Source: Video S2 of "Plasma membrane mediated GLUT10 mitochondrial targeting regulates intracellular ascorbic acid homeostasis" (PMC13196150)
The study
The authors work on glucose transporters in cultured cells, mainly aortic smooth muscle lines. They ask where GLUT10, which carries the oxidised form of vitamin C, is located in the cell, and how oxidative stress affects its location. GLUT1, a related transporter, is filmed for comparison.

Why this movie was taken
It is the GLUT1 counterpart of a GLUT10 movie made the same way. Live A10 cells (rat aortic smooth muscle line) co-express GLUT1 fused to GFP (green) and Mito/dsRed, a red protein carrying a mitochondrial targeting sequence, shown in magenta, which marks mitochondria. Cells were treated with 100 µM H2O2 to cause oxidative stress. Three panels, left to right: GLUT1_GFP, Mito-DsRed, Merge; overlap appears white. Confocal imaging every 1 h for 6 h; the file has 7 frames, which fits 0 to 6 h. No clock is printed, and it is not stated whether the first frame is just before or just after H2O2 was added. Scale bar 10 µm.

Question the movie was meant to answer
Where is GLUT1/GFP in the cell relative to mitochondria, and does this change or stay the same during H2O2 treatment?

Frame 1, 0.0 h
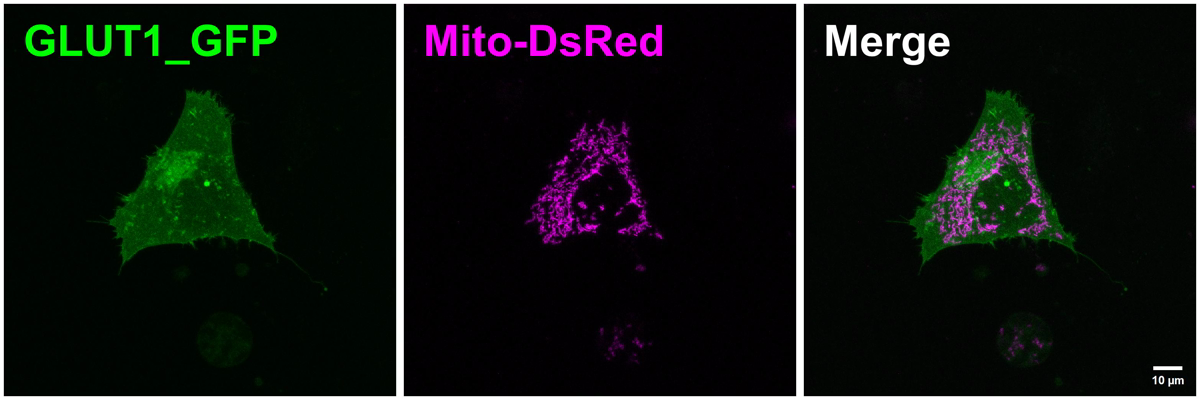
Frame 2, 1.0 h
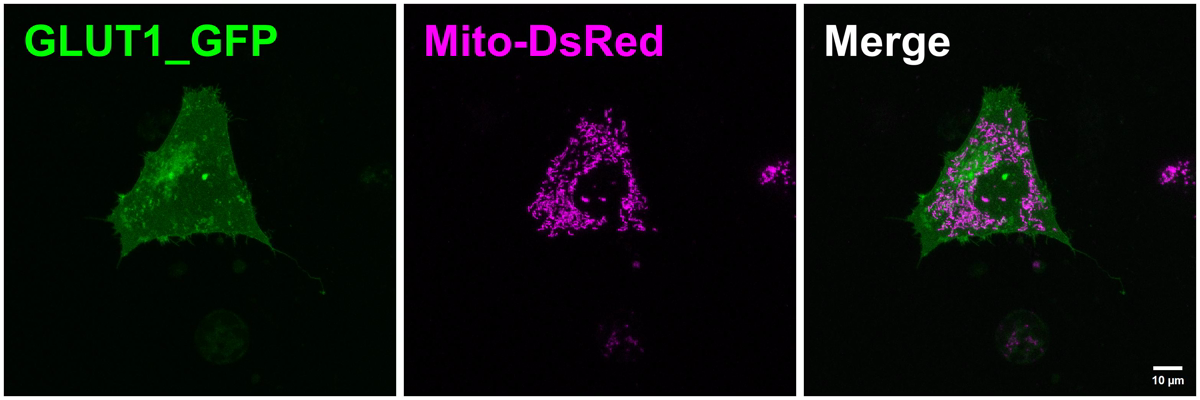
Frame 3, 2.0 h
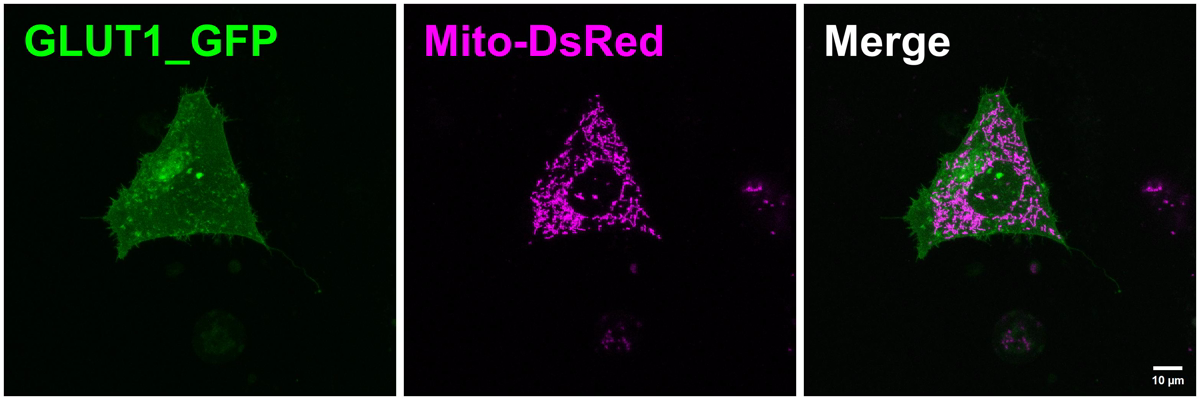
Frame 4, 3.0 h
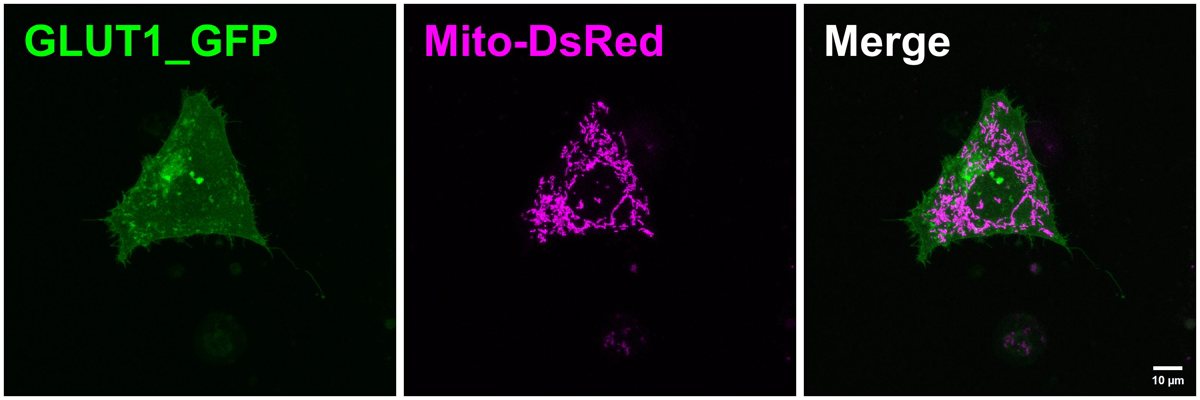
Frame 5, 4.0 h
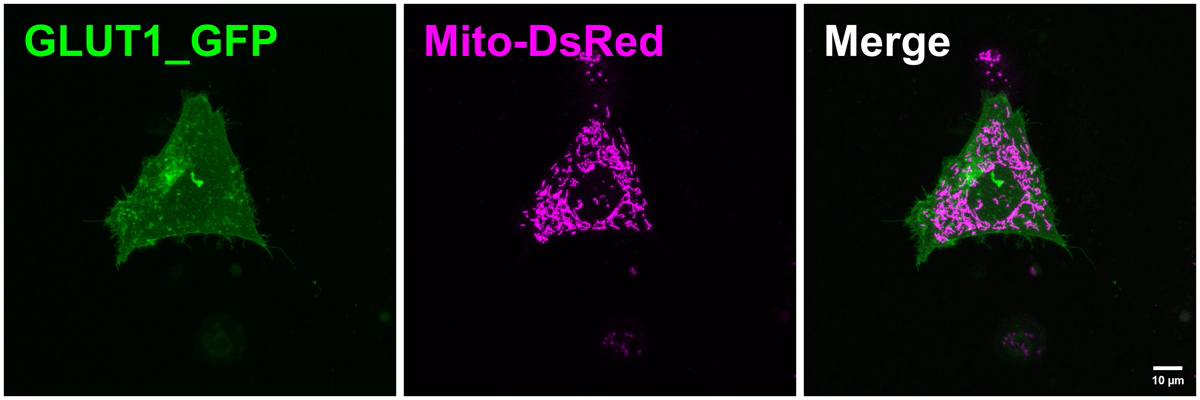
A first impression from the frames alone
A GLUT1-GFP body stays put over the nucleus and grows from one spot into a curved structure. Seen: one bright spot about 2 µm wide at 0 h gains a small partner by 2 h, both are distinct at 3 h, and one curved body about 5-6 µm long occupies the place from 4 h. It keeps nearly the same position relative to the nucleus throughout, while the mitochondria around it rearrange, and it does not match mitochondrial shapes. Inference: ordinary endosomes would be expected to move over hours, so this may be an anchored store such as clustered lysosomes, stacked ER membrane from overexpression, or membrane held in a nuclear groove. Whether the two spots fused or only became aligned in the optical section is not resolved.

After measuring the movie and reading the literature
Two GLUT1 spots over the nucleus become joined
In one stressed muscle cell, two bright clumps of a tagged glucose transporter over the nuclear area brighten and become joined in the image, and because similar long bodies appear in the paper's cells with no stated stress, this is probably ordinary membrane build-up.

What is missing comes first: this is 1 body in 1 GLUT1-GFP cell, with no untreated movie, z-stack or organelle marker. Cause and identity are untested.

The cell makes GLUT1-GFP that lies largely at the plasma membrane, with a bright pool beside the nucleus. Over the nuclear area sits one of the brightest green objects. At 0 h it is a compact spot about 2.6 x 2.2 µm. A faint candidate companion is measurable at 1 h, 4.6 µm away on the side of the perinuclear pool. It is about fourfold brighter at 3 h and holds nearly the same place.

At 1 and 2 h the gap is at background level. From 3 h a bridge well above noise links the spots in 4 of 4 frames, and two peaks 3.1-3.8 µm apart remain to the end. The first reader was right, with two corrections: the link exists by 3 h, not 4 h, and the result is a bridged dumbbell. Summed intensity about doubles by 3 h, then is roughly level. The body carries no mitochondrial signal above nuclear background.

Two measurements weaken "growth". Other bright GFP structures also brighten by about a third over the movie, although the cell median is nearly flat to 5 h. The nuclear GFP ratio, a focus proxy, rises over the same 0-3 h. It returns to its first value at 5 h while the body stays about twice as bright, so whole-cell focus is unlikely to explain it all; local tilt is possible.

Immobility is weak evidence for an anchor: 1 mitochondrial fragment over the same nucleus seems to keep its offset from the body within about 3 µm (derived from a check, identity assumed), although fragment number there varies from 4 to 9.

Is it stress? In Fig. 5I, with no H2O2 stated, 2 of 2 cells show bright elongated bodies, one with unmodified GLUT1. They are another line, without a nuclear marker. Pooling of an over-expressed transporter is the simplest account. Endolysosomes are plausible; stacked ER is a known alternative; H2O2 opposing lysosome coalescence speaks against stress-driven fusion.

The passages read do not mention the body. Fig. S2A shows it unmarked, and its 0 hr and 2 hr panels match movie frames 3 and 1. Rising DsRed and frame similarity favour the movie's order.

Verdict: real in one cell, probably ordinary, stress link unproved.

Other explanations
1. A constant bent structure that tilts or drifts into the optical section, about 30%. For: plane or projection is not stated for this movie; the nucleus/surround GFP ratio rises 0.76 to 0.84 over 0-3 h; core clipped. Against: the ratio is back to 0.77 at 5 h while the body is still about twice as bright as at 0 h, and the bridge persists in 4 of 4 frames. Local tilt is not excluded.

2. Stacked ER (OSER) or tag-driven aggregate, about 10%. For: static bodies of this kind are published for a cytosolically YFP-tagged membrane protein. Against: no clear ER or nuclear-rim GFP pattern by eye, and much of the protein reaches the plasma membrane. FRAP or EM needed.

3. H2O2-driven delivery to endolysosomes, about 5%. For: H2O2 increases GLUT1 binding to the TXNIP arrestin fragment. Against: similar bodies with no stated stress, 1 body in 1 cell, no untreated movie, no loss of total GFP measured.

4. Membrane in a nuclear groove: not separable from 1 without z-data.

5. Frame-order error. Fig. S2A 0 hr matches movie frame 3 and 2 hr matches frame 1 (by eye). Movie order is favoured: mean DsRed rises 44, 49, 54, 57, 63, 68 at 0-5 h, adjacent-frame similarity suits it, and the right-hand neighbour is in frames 2 and 3. A panel swap in the figure is likelier, but the raw time stamps are not available.

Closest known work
Nearest: PMC10852281 (opened): TXNIP binds class I GLUTs; complexes sit in Rab5, Rab7 and LAMP1 vesicles; H2O2 increases GLUT1 binding to the TXNIP arrestin fragment. Same: GLUT1 in intracellular puncta, oxidant link. Differs: HeLa/HEK293T, TXNIP manipulated, no single body followed over hours. Left as new: only the hourly record of two GLUT1-GFP bodies over one nucleus becoming joined, in 1 cell.

PMC4624082 (opened): live GLUT1-EGFP in mammary cells moves to perinuclear and punctate pools within 90-110 min of prolactin. Differs: hormone, no joining bodies described in the passages read.

PMC3618057 (opened): cytosolic YFP tag on Langerin makes large static puncta that are stacked membranes continuous with ER. Same: static bright bodies from a tagged membrane protein. Differs: other protein, identity proved by EM and FRAP.

PMC8610251 (opened): ROS, including H2O2, prevent lysosome coalescence when PIKfyve is inhibited. Opposite direction, other cell type.

Not opened, abstracts only: PMC5695913 (PTEN/SNX27 control of GLUT1 recycling), PMC4440517 (tags alter over-expressed caveolin-1).

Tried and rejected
First nucleus segmentation missed the nucleus and its nuclear values were discarded; redone in checks. The inscribed-circle centre wanders as mitochondria close in, so no speed was reported. Stage drift: debris below the cell shifts by a few µm in x between frames, so only relative positions were used. Duplicate frames: none. Mitochondrial bleed-through: excluded, DsRed over the body matches nuclear background. General rise in GFP display: the cell median is nearly flat to 5 h, but bright structures elsewhere rise by about a third, so part of the doubling may be shared. mmc8 (TIRF near the membrane) is the wrong optical plane and was not inspected. Points at 1 and 2 h in Fig. S2B look identical by eye; not pursued. My first draft put the mitochondrial offset at 2.7 µm; recomputed from a check it is 2.9 µm.

